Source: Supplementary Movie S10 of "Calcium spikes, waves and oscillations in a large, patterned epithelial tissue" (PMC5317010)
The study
The authors culture wing imaginal discs from third-instar Drosophila larvae outside the animal, film a genetically encoded calcium sensor, and test how the culture medium, drugs and genetic changes affect calcium signals.

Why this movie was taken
To follow one disc from its first exposure to fly extract. Discs were dissected and mounted in PBS, which was then exchanged for Schneider's medium with 5% fly extract (from adult flies) and insulin. The clock appears to start around or after the exchange; the exact moment is not stated. All cells express GCaMP5G (grey scale, brighter when cytosolic calcium is higher). The disc is a sac with a columnar layer (disc proper) and a squamous layer (peripodium). Imaging is by LED camera microscopy with a 20x objective, at 23 °C, so out-of-focus light may contribute. Single panel; clock in mm:ss, 00:00 to 83:10. No scale bar visible.

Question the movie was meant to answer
How does the calcium signal behave across the disc, in space and time, during culture with fly extract?

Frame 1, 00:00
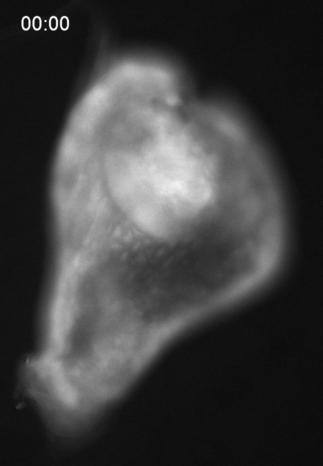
The wing disc is an epithelial sac whose cells will form the adult wing and thorax: a thick columnar layer faces the thin squamous peripodium. Here the broad end is probably the pouch (future wing blade), separated by hinge folds from the tapering notum. In these cells, from other work, phospholipase C makes IP3, which opens IP3 receptors and releases calcium from the ER. SERCA pumps it back, and gap junctions can pass the signal to neighbours (PMC4980486). Fly extract supplies factors known to set off such calcium waves in cultured discs (PMC8601605), so the movie asks where the response starts, how it spreads and whether it lasts.

At this first time point the tissue is uneven: GCaMP is brightest in a broad patch of the presumed pouch, which ends at a curved fold on its notum-facing side, while the tissue just beyond is much darker. The patch may be pouch cells already holding raised calcium, from early extract exposure or from dissection and medium exchange. The rim of the disc is bright too. Folded tissue seen edge-on adds out-of-focus light there, but rim cells may also hold raised calcium, so one frame cannot separate calcium from thickness. If the brightness is calcium, it should move or fade; brightness set by anatomy should stay.

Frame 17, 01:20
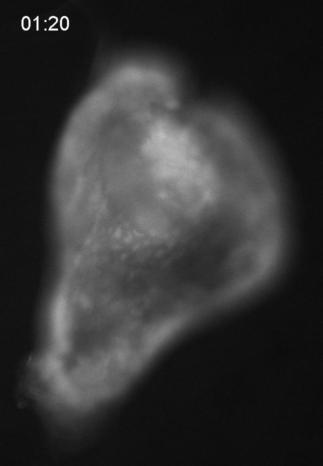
Pouch cells are clearing calcium, but not in step. Most of the early patch has decayed, and high calcium is now held mainly by a block of cells on one side, near the notch in the disc margin. The drop is steepest in the first 20 s, when the cells on the opposite side dim, and the hinge-facing part follows more slowly. This passes the earlier test: the pouch outline stays put while its bright area shrinks and changes shape, so much of the patch was calcium. SERCA and plasma-membrane pumps are probably outpacing release in the dimmed cells.

Between 01:00 and 01:20 the cells nearest the notch brighten again and their bright border edges toward the pouch centre, while cells nearer the hinge keep fading. That suggests renewed local release, perhaps shared through gap junctions, rather than leftover signal alone. The rim and much of the rest of the disc dim too, from falling calcium or bleaching; the uneven pouch pattern cannot be bleaching alone.

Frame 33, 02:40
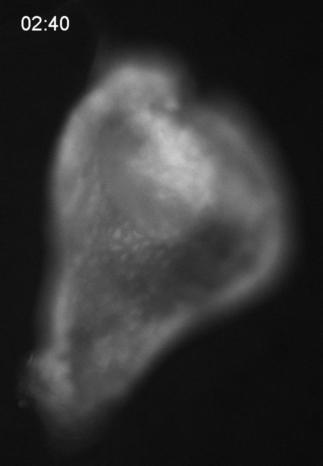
Pouch cells beside the notch are sustaining high calcium by repeated release, while their hinge-facing neighbours keep clearing it. GCaMP rises first at the notch end of the block by 01:40. By 02:00 a second focus appears toward the pouch centre, and by 02:40 the strongest signal lies mid-block, with a ragged border reaching farther into the pouch. The block barely travels as a whole, so this looks more like overlapping local releases than a clean wave. Probably IP3 receptors in neighbouring groups open at different times, with calcium or IP3 shared through gap junctions; IP3 made continuously under fly-extract stimulation could keep the cells re-firing before SERCA returns them to baseline.

The response is not confined to the pouch. Patches in the notum brighten and fade in different places within 20–40 s, and the notum tip ends dimmer, while the margin on the far side of the notch brightens by 02:40. Such reversals and opposite changes argue against bleaching as the main cause, although out-of-focus light hides which layer is responding.

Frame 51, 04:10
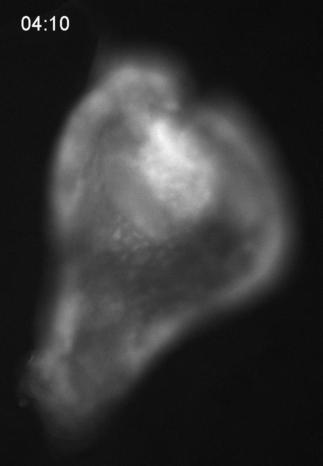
The pouch cells beside the notch fire again, more strongly and with more coordination than before. GCaMP in the block as a whole does not ease first: up to 03:20 only the cells on its outer edge, facing the far-side margin, clear calcium, while the middle holds or rises. Between 03:20 and 03:40 the middle of the block brightens sharply, together with its pouch-centre side. The notch end follows and peaks by 04:20, and the outer edge is rising again by 03:50–04:10. This outward order, over roughly half a minute or more, is more directional than the overlapping releases described earlier and fits a short wave from the middle of the block, probably carried by calcium or IP3 through gap junctions and amplified at IP3 receptors.

The signal stops at a fairly sharp edge within the pouch; beyond it, cells rise only weakly, mainly near the hinge. Those neighbours may be refractory after their earlier decay, or less sensitive or less well coupled.

Notum cells keep their own timing: central patches fade by 03:20, return by 03:40–04:00, then dim again, while one flank brightens around 04:00. No single pacemaker appears to drive the whole disc.

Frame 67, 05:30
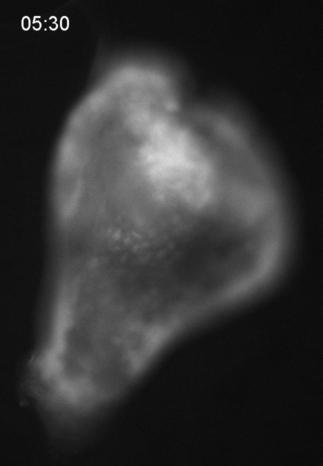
The pouch cells beside the notch are now coming down from their strong firing, and they clear calcium about as fast as they released it. The notch end is brightest at 04:20, and by 04:40 the peak lies mid-block, with the outer edge facing the far-side margin at its own maximum. The block's hinge-facing edge draws back between 04:20 and 04:50, and the whole block is dimmer by 05:20–05:30: GCaMP there gives back most of its gain in about a minute, much as it took 70 s to rise. It then stays well above the rest of the pouch. The shifting peak fits a short wave, and the high level left behind suggests that continued release, probably from ongoing IP3 production, offsets SERCA uptake. Most of the pouch beyond the block's edge still does not join in, so the barrier noted earlier has held.

Notum cells are more dynamic. The flank on the notch side of the disc brightens at 04:40, patches light up farther inside by 05:00, and cells around the tip follow by 05:20–05:30 while the centre stays darker. This order suggests signal passing between neighbours, perhaps through gap junctions, although separate local releases could look similar.

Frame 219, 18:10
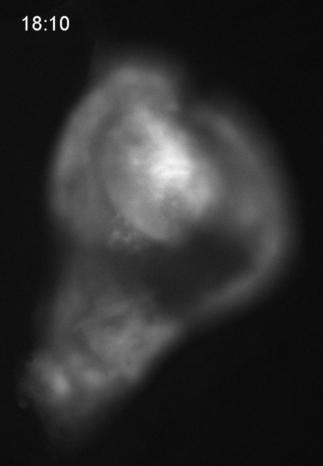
The pouch is still releasing calcium after 18 minutes, and cells outside the notch-side block now take part, so the barrier described earlier is not fixed. Hinge-facing pouch cells first clear to a low near 06:30, then rise again at 09:40–10:40. Cells across from the block light up by 14:00 and have quietened by 14:40. By 17:30 hinge-facing cells are active again, separated from the block by a darker band, and by 18:10 raised calcium reaches most of the curved pouch edge. Those neighbours were probably refractory or less excitable. The dark band favours separate local release over a single front, though a route through out-of-focus cells is possible.

The block itself is not locked high: by 16:50 it has collapsed to a strip near the notch, yet it refills by 17:30–18:10. Stores still release calcium and pumps still clear it.

The notum flank opposite the notch is the first region to rest between discrete pulses. It fires at about 07:50, 12:20 and 16:10, roughly every four minutes, and is nearly dark at 14:40. The last pulse starts toward the hinge end and reaches the tip about a minute later, as expected for a wave relayed along coupled edge cells. Activity then spreads through the notum centre and tip by 18:10, still without one obvious pacemaker.

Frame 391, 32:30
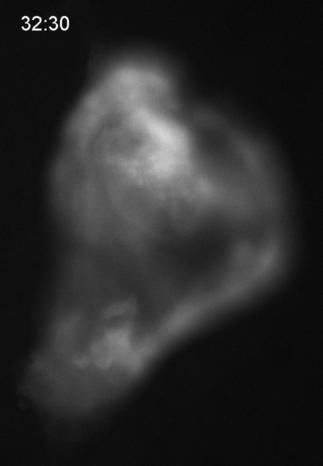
Half an hour into culture the disc has not settled: its cells still cycle between calcium release and clearance, so neither receptor desensitisation nor store depletion has ended the response. The deepest change so far comes at 24:00–25:10, when the notch-side block falls to about half its previous level. It then fires at 26:10 as strongly as at any earlier time, drops again at 27:40, and refills by 29:00, after which its peak shifts among the notch end, middle and outer edge. Prolonged flicker is giving way to bursts and lulls, probably because more cells now recover together.

Release can also begin elsewhere. Hinge-facing pouch cells light up at 28:20, before the block recovers, which supports several excitable sites over one fixed source. By 32:30 that half of the pouch is quiet again.

Edge cells pass activity around the disc in both directions. During the pouch lull it moves from the far-side margin along the adjoining notum flank (24:10–24:30) to the tip (24:50) and up the opposite flank (25:10). At 30:00–32:30 the order reverses: that flank and the tip fire first, the other flank at 31:10, and the margin by 31:50–32:30. This fits a wave in coupled edge cells, although staggered local releases remain possible. The margin had been active at 27:00–28:20 and quiet at 29:40, so its cells recover within minutes.

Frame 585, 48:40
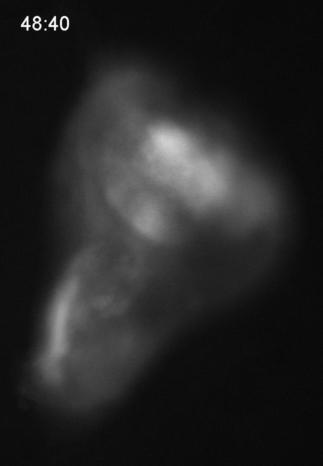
Pouch cells now join into strong waves separated by partial recovery. Hinge-facing pouch cells lead at 36:20–37:10, the notch-side block follows and peaks at 38:20, and the notch end peaks at 38:40 with the margin lobe beyond it. The next wave begins at the block's outer, hinge-facing end near 42:40, peaks in the block at 43:50 and crosses the notch end by 44:10. A third is building at 48:30, again after hinge-facing cells (from 48:00), with a separate focus across a darker band at 48:40. Between waves the block falls to less than half its peak, at about 40:00, 45:50 and 48:00, while the pouch centre keeps flickering. This fits release relayed through gap junctions, with cells behind the front needing recovery; strong peaks show that stores refill.

The far-side margin joins each wave by different routes. At 37:30–38:40 activity runs from its notum-facing part toward the notch. At 43:50 margin cells nearer the pouch brighten first, and the signal reaches the notum-facing edge by 45:20 as the first cells dim, so the margin probably conducts both ways. A strip on the adjoining notum flank lights independently around 44:50, so two fronts may meet there.

On the opposite side, the notum flank fires at 43:40, goes quiet, and fires again at 48:30, so its cells recover within about five minutes.

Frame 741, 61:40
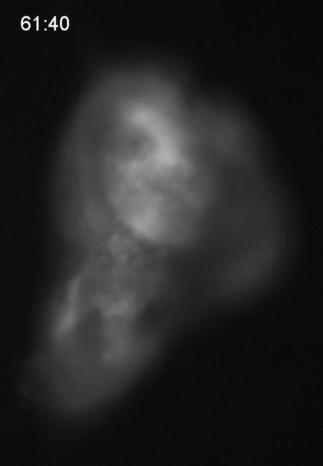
The pouch keeps firing in waves about every 5.5–6 minutes, and by an hour a wave can cross almost its whole width. The block peaks at 49:00 and again at 55:00. The second wave starts in the block's outer, hinge-facing end at about 53:30 and moves to the notch end by 54:50, then lights the margin lobe beyond the notch by 55:30. The block then collapses: by 56:50–57:30 only a small group of pouch cells stays high, so most of it has cleared its calcium. From 59:00 release expands from cells on the outer side of the pouch, reaches the centre by 60:20, where GCaMP is very bright, and extends to the hinge-facing edge by 61:00, while the starting side dims. A front with recovery behind it fits a wave, probably IP3 or calcium passing through gap junctions and amplified at IP3 receptors. The dark band seen earlier is crossed, so it was probably a temporary refractory zone. By 61:40 the pouch is clearing unevenly, leaving a curved band and a hinge-facing patch.

The far-side margin receives two inputs around 56 minutes. Its pouch-adjacent part lights with the pouch wave and fades, while a separate front starts on the adjoining notum flank at 55:50 and climbs to the lower margin by 57:10–57:20, away from the notum. The opposite notum flank fires at 58:20, is quiet by 59:40 and is partly active again at 61:40, so it recovers within about three minutes.

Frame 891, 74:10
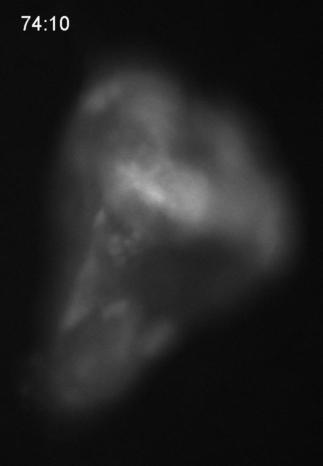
The pouch now fires as discrete waves separated by near-silence, so more than an hour in fly extract has neither exhausted its stores nor locked its calcium high. After falling nearly dark by 64:00, the pouch lights a few cells near the notch end at 65:10–65:30. Release grows into the brightest wave yet, peaking in the block at 66:20 and on its outer side at 67:00. The far-side margin follows at about 68:00, then its notum-facing end at 69:00. Hinge-facing pouch cells are last: an arc is active at 68:40, shrinks to one focus, and is almost gone by 70:40. The whole pouch, including the notch-side block, is then dim, so tissue thickness adds little to pouch brightness.

A small group of notch-side cells rises again at 71:20 and is intense by 72:00. GCaMP spreads across half the pouch by 72:50 and toward the hinge and far-side margin by 73:30. By 74:10 the starting cells are dark, as expected for a relayed wave with recovery behind it. Recovered cells probably let a local release recruit coupled neighbours, and both waves now start near the notch rather than near the hinge.

The margin's delay after the block, about 1.7 minutes each time, suggests that signal is passed outward to it, although shared timing is possible. The opposite edge fires at 70:00–71:20 while the pouch is quiet, so it keeps its own rhythm.

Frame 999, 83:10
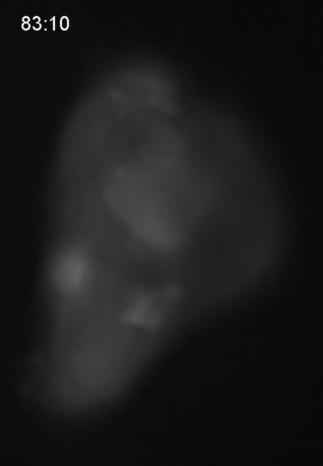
The pouch runs another wave from the same notch side about six minutes after the last, so this site probably acts as a recurring initiator once neighbours have recovered. At 77:40 only a small group of cells there is active; GCaMP then strengthens and reaches the pouch centre by 79:00. The peak moves to the hinge-facing side by 80:20 as the starting cells dim, leaving a fading curved band at 81:00 and a nearly resting pouch by 82:30. Continued IP3 production probably restores the trigger while SERCA refills the stores.

The far-side margin lights first at its notum-facing end: activity leaves the adjoining notum flank at 78:10–78:30 and peaks on the lower margin at 78:40, before the pouch front visibly reaches it. That patch fades by about 79:20. The middle of the margin then rises with the arriving pouch front and peaks at 80:10–80:30, and a last patch near the notch flares at 81:30. Two inputs therefore reach this edge, which supports two-way conduction and weakens the idea that the pouch simply drives the margin.

Notum and hinge cells still fire in scattered patches, including two separate foci at 83:10 while the pouch rests. After 83 minutes in fly extract, the disc shows recurrent, regional release and clearance rather than a sustained rise or one shared clock.

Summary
Wing disc cells probably release ER calcium through IP3 receptors, clear it with SERCA and relay the signal through gap junctions, as shown in similar cultures (PMC4980486); GCaMP5G reports only the calcium. At 00:00 much of the pouch was already raised. It soon decayed to a notch-side block, which re-fired strongly by 04:10, and by 18:10 raised calcium reached most of the pouch.

Regions moved from prolonged activity to pulses at different times. The notum flank opposite the notch pulsed about every four minutes from 8 minutes. The far-side margin first fell fully to rest near 25 minutes. The pouch flickered for about 24 minutes, broke into bursts and lulls, and from 38 minutes fired waves every 5.2–6.2 minutes (block peaks at 38:20, 43:50, 49:00, 55:00, 60:30, 66:20, 72:30 and 78:40), at first over continued flicker. After about 62 minutes it fell nearly quiet between waves, yet peaks stayed strong, so the quiet was not exhaustion. The notum, hinge and margin kept firing regionally, and two foci were active at 83:10 while the pouch rested.

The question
The movie answers most of it. Calcium in fly extract is neither uniform nor sustained: the pouch moves from patchy activity (04:10, 18:10) to recurrent waves separated by rest (65:10–70:40, 71:20–74:10, 77:40–82:30), while other regions keep partly separate timing. This movie alone has no control or pre-exposure baseline, and insulin is present. The paper's other movies help: a disc in Schneider's medium alone (S7a, about 11 minutes) shows only isolated flashing cells, and the same disc in extract (S7b) shows tissue-wide flicker and waves. In separate work insulin alone did not give periodic waves (PMC8601605). Most of the rim's dimming is lost calcium: its notum-facing part falls from about 105 grey levels to about 30, then holds that floor from 25 minutes while flaring back to 99 at 38 minutes. Some bleaching may add to weaker late peaks there. The responding layer is unresolved, and wave speed cannot be measured without a scale.

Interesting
1. The pouch organises itself from flicker into a slow rhythm, and S7b does the same: flicker until about 85 minutes on its clock, then waves about 6.5 minutes apart. In other work, flutter occurs at high extract doses and waves at lower ones, and a model explains this by how many cells exceed an IP3-production threshold (PMC8601605). Stimulation may therefore fall here, as extract factors degrade or receptors desensitise. The change is clear; the cause is a guess. Test: perfuse fresh extract late, or step its dose, and measure the interval between waves.

2. The starting site moves. Waves from 38 to 60 minutes begin on the hinge-facing or outer side of the pouch and reach the notch end later; the last three begin near the notch and spread outward, reaching hinge-facing cells last. Activation maps of the whole pouch agree, so I am fairly sure of the shift; why it happens is unknown. Test: uncage IP3 at chosen sites early and late.

3. The margin lobe beside the notch usually brightens after pouch waves, and the far-side margin's middle lags the block by about 1.7 minutes in the last three. Yet fronts also reach its lower end from the notum flank (56–57 and 78:40). Coupling is probably partial and two-way; confidence is moderate, since separate local releases could mimic it. Test: knock down Inx2 regionally and film both layers confocally.

